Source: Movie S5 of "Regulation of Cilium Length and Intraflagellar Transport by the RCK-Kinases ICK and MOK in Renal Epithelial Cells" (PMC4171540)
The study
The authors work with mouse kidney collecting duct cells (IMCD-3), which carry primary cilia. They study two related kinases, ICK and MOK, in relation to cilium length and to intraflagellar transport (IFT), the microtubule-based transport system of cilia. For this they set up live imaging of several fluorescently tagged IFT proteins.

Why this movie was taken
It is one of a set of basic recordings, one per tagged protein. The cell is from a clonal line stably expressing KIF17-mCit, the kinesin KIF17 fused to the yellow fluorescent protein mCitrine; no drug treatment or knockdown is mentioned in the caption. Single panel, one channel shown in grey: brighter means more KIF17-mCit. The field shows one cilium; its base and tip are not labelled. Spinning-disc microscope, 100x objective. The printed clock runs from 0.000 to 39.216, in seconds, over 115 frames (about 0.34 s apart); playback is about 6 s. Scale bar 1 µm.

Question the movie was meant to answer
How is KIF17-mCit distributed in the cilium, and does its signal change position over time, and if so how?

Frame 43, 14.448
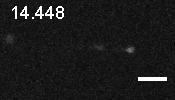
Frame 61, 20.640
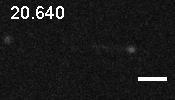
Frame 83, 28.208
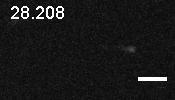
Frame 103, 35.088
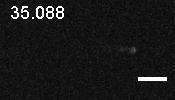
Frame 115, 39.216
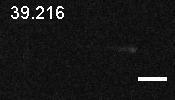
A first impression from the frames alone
A late KIF17 group may bud from the tip and creep backward. Seen: at 33.4-34.4 s a short tail adjoins the pool. At 35.1-36.8 s it becomes a distinct patch whose distance from the pool grows from roughly 0.3 to 0.45 µm, while the pool dims and almost no KIF17 is visible farther back that could have supplied it. The notes treated this group as arriving or queuing motors. Inference: without a visible precursor on the shaft, departure from the tip is at least as likely, by backward transport, diffusion or passive carriage on returning trains. This would be the clearest candidate for return of KIF17 in the movie.

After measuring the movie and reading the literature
Late KIF17 patch brightens without visibly retreating
In one cilium, a faint patch of the motor protein KIF17 brightens just behind the tip near the end of the movie, but it does not measurably move backward or match a loss from the tip, so this one event is not good evidence of motors leaving the tip; where the patch comes from is not settled.

The tests this claim needs most, photoactivation at the tip and dynein block, cannot be run. Two that could be run, backward movement and a pool loss matching the patch gain, both came out against it. The rival reading, arrival from the shaft, also lacks its key support: no arriving track was found and the fall in shaft light is not significant.

KIF17 walks towards the tip of the cilium and must get back. The first reader proposed that a late group, frames 98-111, buds from the tip pool and creeps backward.

Seen: in this one cilium, light just behind the tip nearly doubles between frames 100-103 and 107-109, about five times the noise, with a gap before the pool. Compression may sharpen that gap, since a block edge lies on it.

Retreat is not seen. A free fit makes the distance grow from 0.26 to 0.44 µm, but with a fixed pool shape the peak stays near 0.41 µm through frame 112. The method recovers a synthetic patch that moves as claimed. Two cautions: the centroid shifts back 0.07 µm as light is added on the base side, and the peak is more fixed than noise predicts, so compression may pin it.

The budget fails too. While the patch gains 44 units the pool loses about 10; most pool dimming comes after frame 106, when the patch has stopped growing.

Two earlier transients occur at the same place, frames 52-57 and 72-77. In 2 of 2 the pool falls as the patch rises and recovers as the patch fades. The recovery suits arrivals merging into the pool; the fall suits departure, bleaching or focus. The third is cut off by the movie's end. Gathering of shaft KIF17 is my leading reading at only 45%; departure 25%, focus 20%, codec 10%. Cause and molecular direction are untested.

A clearer candidate for return is 1 group in frames 8-20, whose distance from the pool grows from 9 to 19 pixels (kymograph). So the late patch is not the clearest one.

The paper already reports retrograde KIF17 in these cells, 94 particles at about 0.44 µm/s, without describing this patch in the passages or figures I saw. In Chlamydomonas, kinesin-II diffuses back instead; this movie cannot separate such mechanisms. The scale bar gives speeds several times below those published, so distances are relative.

Conclusion: patch real, backward creep not supported, origin unresolved, KIF17 return already published.

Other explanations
1. Departure from the tip by dynein, diffusion or passive carriage (about 25%). For: no precursor on the shaft; late pool dimming; centroid shift of 0.07 µm; pool falls during the rise of 2 of 3 transients. Against: in the late event the pool loses only about 10 units of window signal while the patch gains 44, the peak does not retreat, and patch and pool then fade together. A group in frames 8-20 does show steady separation, 9 to 19 px, so retreat is detectable. Slow diffusive broadening without peak movement is not excluded.

2. Focus or cilium tilt (about 20%). For: pool position drifts 132.0 to 133.4 to 132.1 px, pool peak falls from 38 to 31 at frames 104-108, earlier pool dips reverse. Against: pool transverse rms width has no lasting broadening (1.43-1.85 px). No z information, so not excluded.

3. Codec effects (about 10% as main cause). For: strong 8-px blocks, one edge at the gap (x=128); noise correlation between frames 0.66; stripes on the pool in frames 100-105; peak more fixed than simulated. Against: the patch gain is about 5 null sd and the patch block changes as much as background. Codec may sharpen the gap and pin the peak without creating the patch.

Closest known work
PMC4171540 (source, opened): nearest. Reports and quantifies retrograde KIF17-mCit in the same cells (94 particles); same protein and direction, but not this patch and not tip budding.

PMC5662288 (opened): Chlamydomonas; trains split and remix at the tip, kinesin-II leaves by diffusion. It cites the source paper among evidence that metazoan kinesin-2 motors return by retrograde IFT. Differs in organism, motor and single-train resolution.

PMC5808637 (opened, passages): Arl3/RP2 control GFP-Kif17 at the tip; passages concern delivery, not departure. PMC4547097 (opened, passages): KIF17 in receptor delivery in IMCD3 cells.

PMC5331336, PMC4284812: abstract openings only.

Left as new: only an unexplained late brightening behind one tip, which is not a supported finding.

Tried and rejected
Free two-Gaussian fit: growing distance, lost with a fixed pool shape. A mirror-subtraction script failed on an index error. Compact precursor search: diffuse signal only. Shaft supply: looked like 40 to 23 units, but not significant against a matched null, so the arrival reading was lowered from 60% to 45%. Ridge fits over frames 96-113 latched onto the pool at first; several in other movies are jumpy and used only for direction. The frames 8-20 track could not be used for a pool budget: pool and patch both fade.

Not possible here: photoactivation, dynein-2 block, z focus, a second KIF17 cilium, uncompressed data.

Scale caveat: tracks in this movie run at about 0.09-0.12 µm/s by bar and clock, against 0.40-0.46 published; transverse width would be about 0.17 µm. The bar may be wrong by over 2-fold (inference), so distances are relative.

